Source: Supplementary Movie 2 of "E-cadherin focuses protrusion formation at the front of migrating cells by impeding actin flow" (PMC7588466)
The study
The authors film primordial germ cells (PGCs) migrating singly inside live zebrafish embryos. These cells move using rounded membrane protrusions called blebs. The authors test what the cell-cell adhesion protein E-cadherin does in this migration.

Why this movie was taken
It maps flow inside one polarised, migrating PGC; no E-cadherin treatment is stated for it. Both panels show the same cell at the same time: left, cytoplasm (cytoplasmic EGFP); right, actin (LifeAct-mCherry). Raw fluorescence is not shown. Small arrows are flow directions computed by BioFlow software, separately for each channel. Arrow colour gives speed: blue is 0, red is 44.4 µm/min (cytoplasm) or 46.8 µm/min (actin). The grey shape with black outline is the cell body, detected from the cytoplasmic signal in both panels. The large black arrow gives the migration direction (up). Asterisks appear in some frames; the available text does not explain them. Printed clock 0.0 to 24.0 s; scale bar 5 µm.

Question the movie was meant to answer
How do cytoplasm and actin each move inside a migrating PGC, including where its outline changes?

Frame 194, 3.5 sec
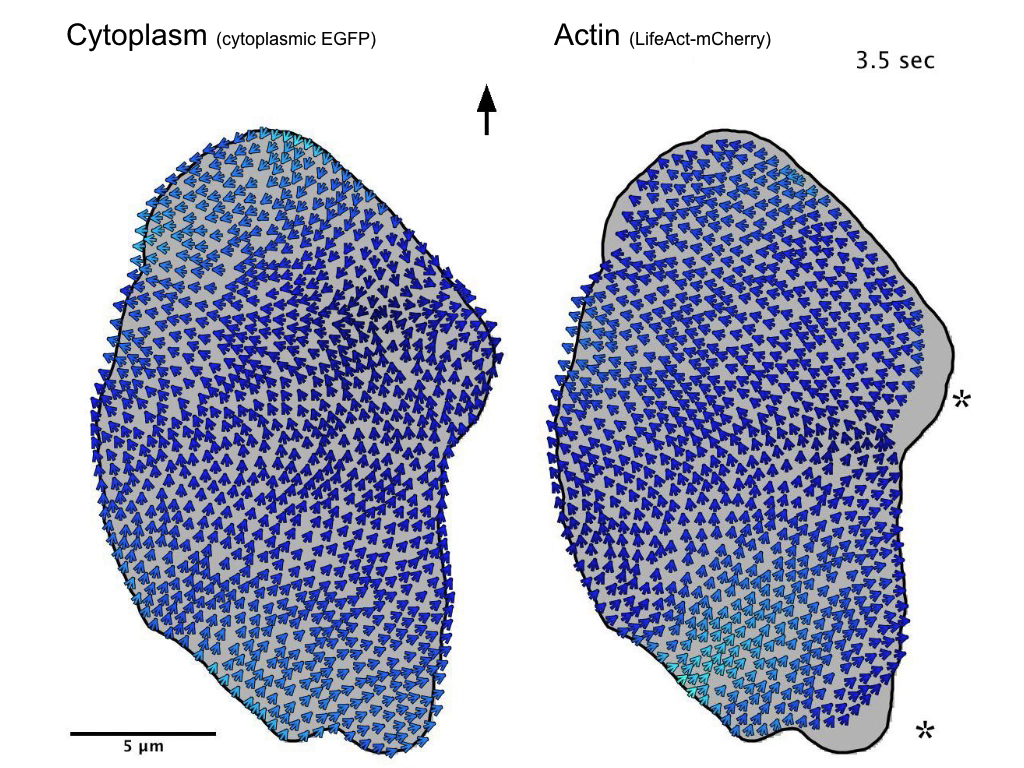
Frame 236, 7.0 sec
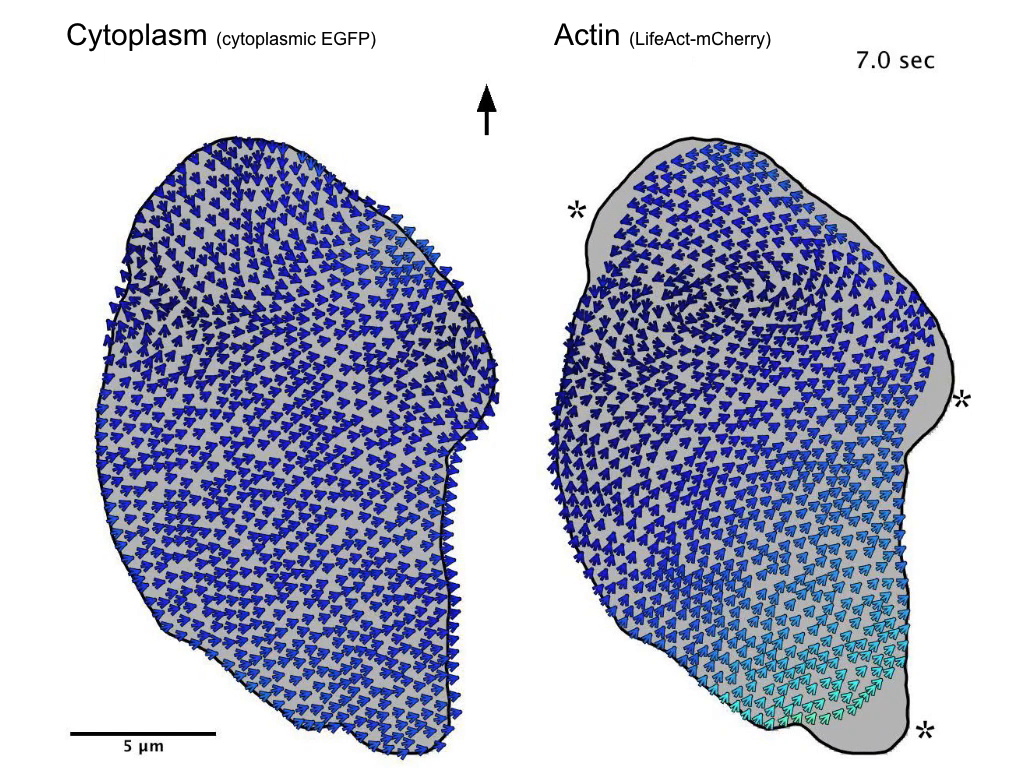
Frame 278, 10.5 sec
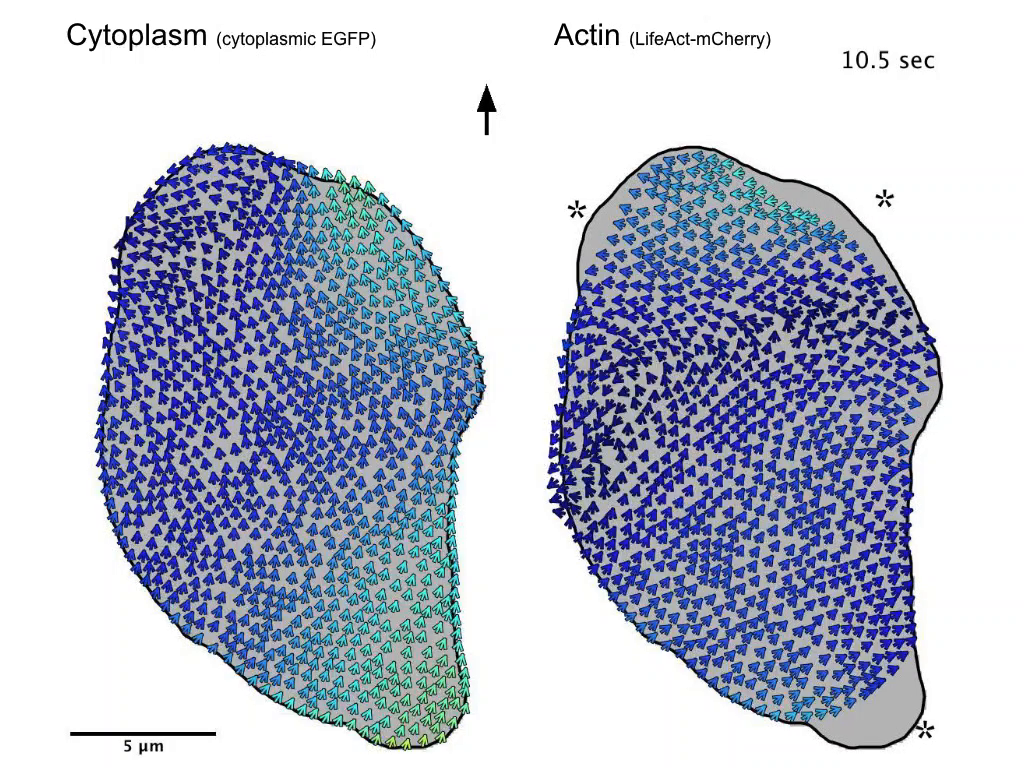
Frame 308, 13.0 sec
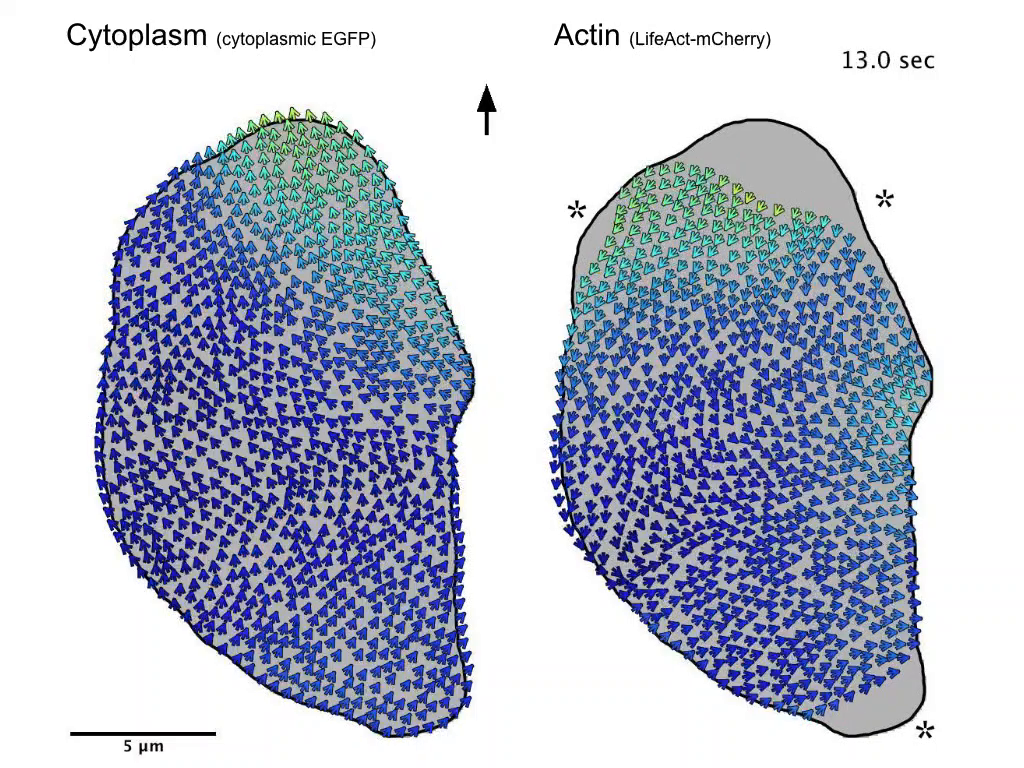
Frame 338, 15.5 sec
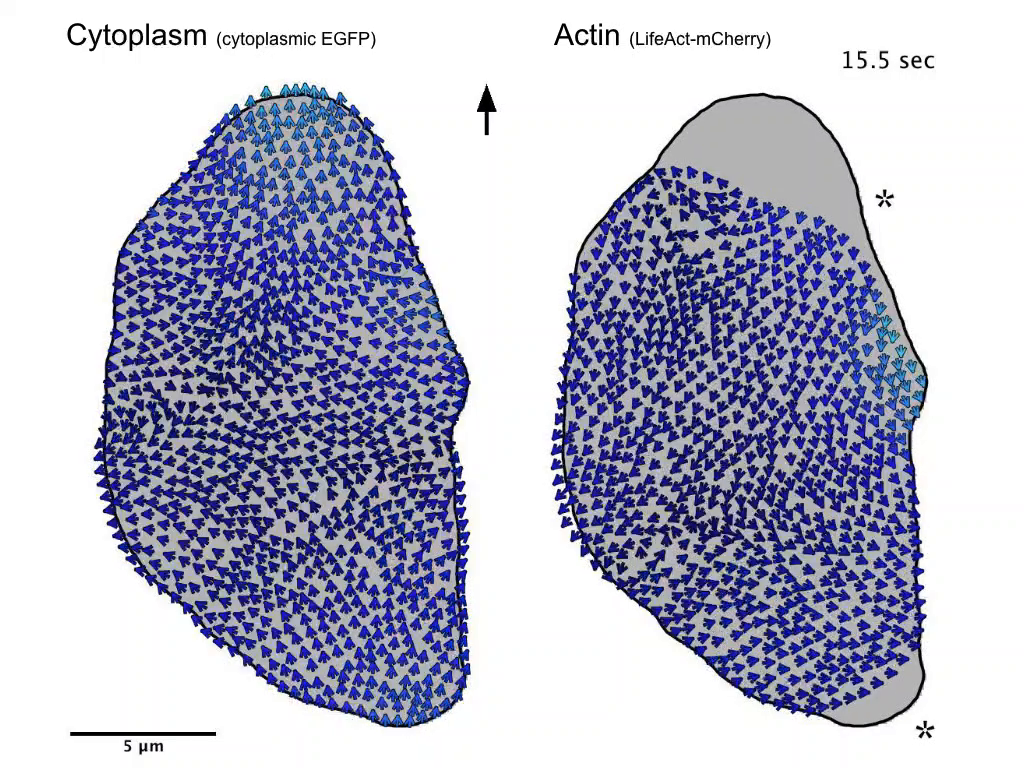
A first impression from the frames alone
Front actin is repeatedly swept away from the future bleb site seconds before the bleb opens. Seen: a patch of fast actin flow recurs at the right front margin at about 4, 4.5, 5.5, 6, 6.5, 8, 9 and 9.5 s. It is directed mainly toward the left shoulder. A gap without actin vectors appears there by about 8 s, the margin bulges near 10 s, and strong cytoplasmic inflow comes only at 11.5 s. The site that becomes the new front is therefore marked by tangential actin flow about 6-8 s ahead. Inference: repeated sideways shear or contraction may strip or thin the cortex and so choose the bleb site, instead of pressure finding a random weak spot. The notes mention the leftward flow but not its recurrence at the winning site as a possible predictor.

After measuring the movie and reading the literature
Front actin slides away before a germ-cell bleb
In one migrating zebrafish germ cell, actin at the front repeatedly moves sideways and inward for about six seconds before a bubble-like protrusion opens there, but the same flow covers a wider stretch of the front, and a check of 21 outward bulges in two other cells could not show that it forecasts them.

First, what was not shown. Whether front actin flow forecasts bleb sites needs many blebs. This movie holds one leading bleb in one cell. A coarse test on 21 bulges in two cells of Movie 6 was not significant in time, and cause is untested.

Zebrafish germ cells move by blebs, bulges that open where the actin cortex lets go of the membrane. The first reader saw actin repeatedly swept sideways from the spot where the next leading bleb opened, and proposed that this shear chooses the spot.

The sweep is real. From arrows in 49 distinct maps, actin at the later site exceeds 15 um/min in 8 of 12 maps between 4.0 and 9.5 s. The vector-free gap widens from about 0.5 to 1.4 um, and cytoplasm flows in from 10 s, strongly by 11.5 s. Cytoplasm is slower and most of the cell mostly still, so drift does not explain it.

The description needs two corrections. The motion is as much inward as sideways. And it is not special to the site: the apex is as fast (15.2 against 16.3 um/min), divergence peaks beside the site, and larger gaps open at the tail and left shoulder without divergent fast flow.

In Movie 6, pre-event speed was above the perimeter median in 10 of 21 events and inward flow in 12 of 21, both chance. Divergence was above it in 18 of 21, which favours the proposal. But those same angles also rank high at other times (0.57 against 0.66, p = 0.13). So divergence may mark margin that often blebs rather than the coming bleb; the sample cannot separate these.

A concave margin does not explain the site: it was flat at 4-6 s and dented only from 8 s, after the flow began.

The likeliest account, about 70%, is ordinary retrograde flow at a polarised front, leaning left in this cell. True cortex detachment is inferred; no raw image is shown.

The paper covers most of this. Fig. 2e prints this cell at 6.0 and 12.5 s; the text says actin flows away from the forming protrusion; Fig. 2f averages flow over 10 s before a bleb; Suppl. Fig. 5 gives only front-rear averages. Reviews describe flow clearing linkers from the front and the faster-flowing part of a front losing out, opposite to the proposal. Cortex gaps before blebs are known in Dictyostelium. What is left is where within the front flow starts, a one-event lead.

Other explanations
1. Sideways shear strips the cortex and helps choose the site (first reader): about 15%. For: right order in 1 of 1 bleb; in Movie 6 divergence before the event was above the perimeter median in 18 of 21 events (5 of 6 control, 13 of 15 e-cadherin MO), mean percentile 0.65, Wilcoxon p = 0.006, uncorrected, events not independent. Against: the same angles at other times already rank 0.57 versus 0.66, p = 0.13; speed 10 of 21 and inward flow 12 of 21 are at chance; divergence peaks off the site, and gaps open elsewhere without it.
2. Bleb nucleation from a concave margin: about 7%. Dictyostelium blebs favour concave sites. For: the margin sinks before bulging. Against, now measured: the site is flat, not distinctly concave, at 4-6 s (about 0.02-0.13 per um; percentile 0.31-0.40 of the perimeter); the dent appears at 75-80 deg only from 8 s, at most -0.15 per um, after the flow has begun.
3. Optical-flow, segmentation or out-of-plane artefact: about 8% for the whole pattern, higher for the exact gap width because actin vectors exist only where actin was segmented. Against: the flow is local, recurrent and weak in the cytoplasm channel.

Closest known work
Nearest: PMC7588466 (source; opened, passages, Fig. 2, Suppl. Fig. 5): same cell, same pre-bleb window, front retrograde flow. What is left as new: where within the front the flow starts, its recurrence over 4-9 s at the later bleb site, and its relation to the next bleb (1 event).
PMC9337749 (review by Schick and Raz; opened, passages): retrograde flow carries linker proteins rearward, leaving a front that blebs; whole-cell scale, not per bleb. It cites Olguin-Olguin et al. 2021, which two searches did not return and I did not open.
PMC8260996 (review by Aalto, Olguin-Olguin and Raz; opened, passages): asymmetric front flow; the part with faster retrograde flow loses actin and the other part leads; opposite sense to the proposal.
PMC9037949 (Dictyostelium; opened, passages): cortex gaps before membrane detachment at bleb sites, with myosin clusters; same order of gap then bleb, no flow predictor in the passages read.
PMC5532237 (Dictyostelium; opened, passages): cell geometry predicts bleb sites; no flow in the passages read.
PMC6391022 (zebrafish PGCs, BioFlow; opened, passages): cytoplasm flow into blebs; no actin flow in the passages read.
PMC9473612 (Drosophila PGCs; abstract opening only, not opened): global retrograde cortical flow.

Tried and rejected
Whole-cell drift as the cause: rejected for most of 4-9.5 s. Periodic pulses: none. Repeated or spliced maps: none. Gap as unique mark of the site: rejected; larger at tail and left shoulder. Fast flow unique to the site: rejected; apex equally fast. Prior concavity at 4-6 s: not found. Movie 6, same angle at other times, per cell: speed, tangential speed, divergence, inward flow and cortical LifeAct all p 0.30-0.91; pooled, speed p = 0.93, inward p = 0.78, divergence p = 0.13. The method sees outward actin motion during events (percentile 0.87-0.88).
AGAINST MY READING: divergence above the perimeter median in 18 of 21 events; weak flank flow in the e-cadherin MO cell.
A first Movie 6 run returned nothing and was rerun at half resolution; the end of a check failed and was completed in a check.

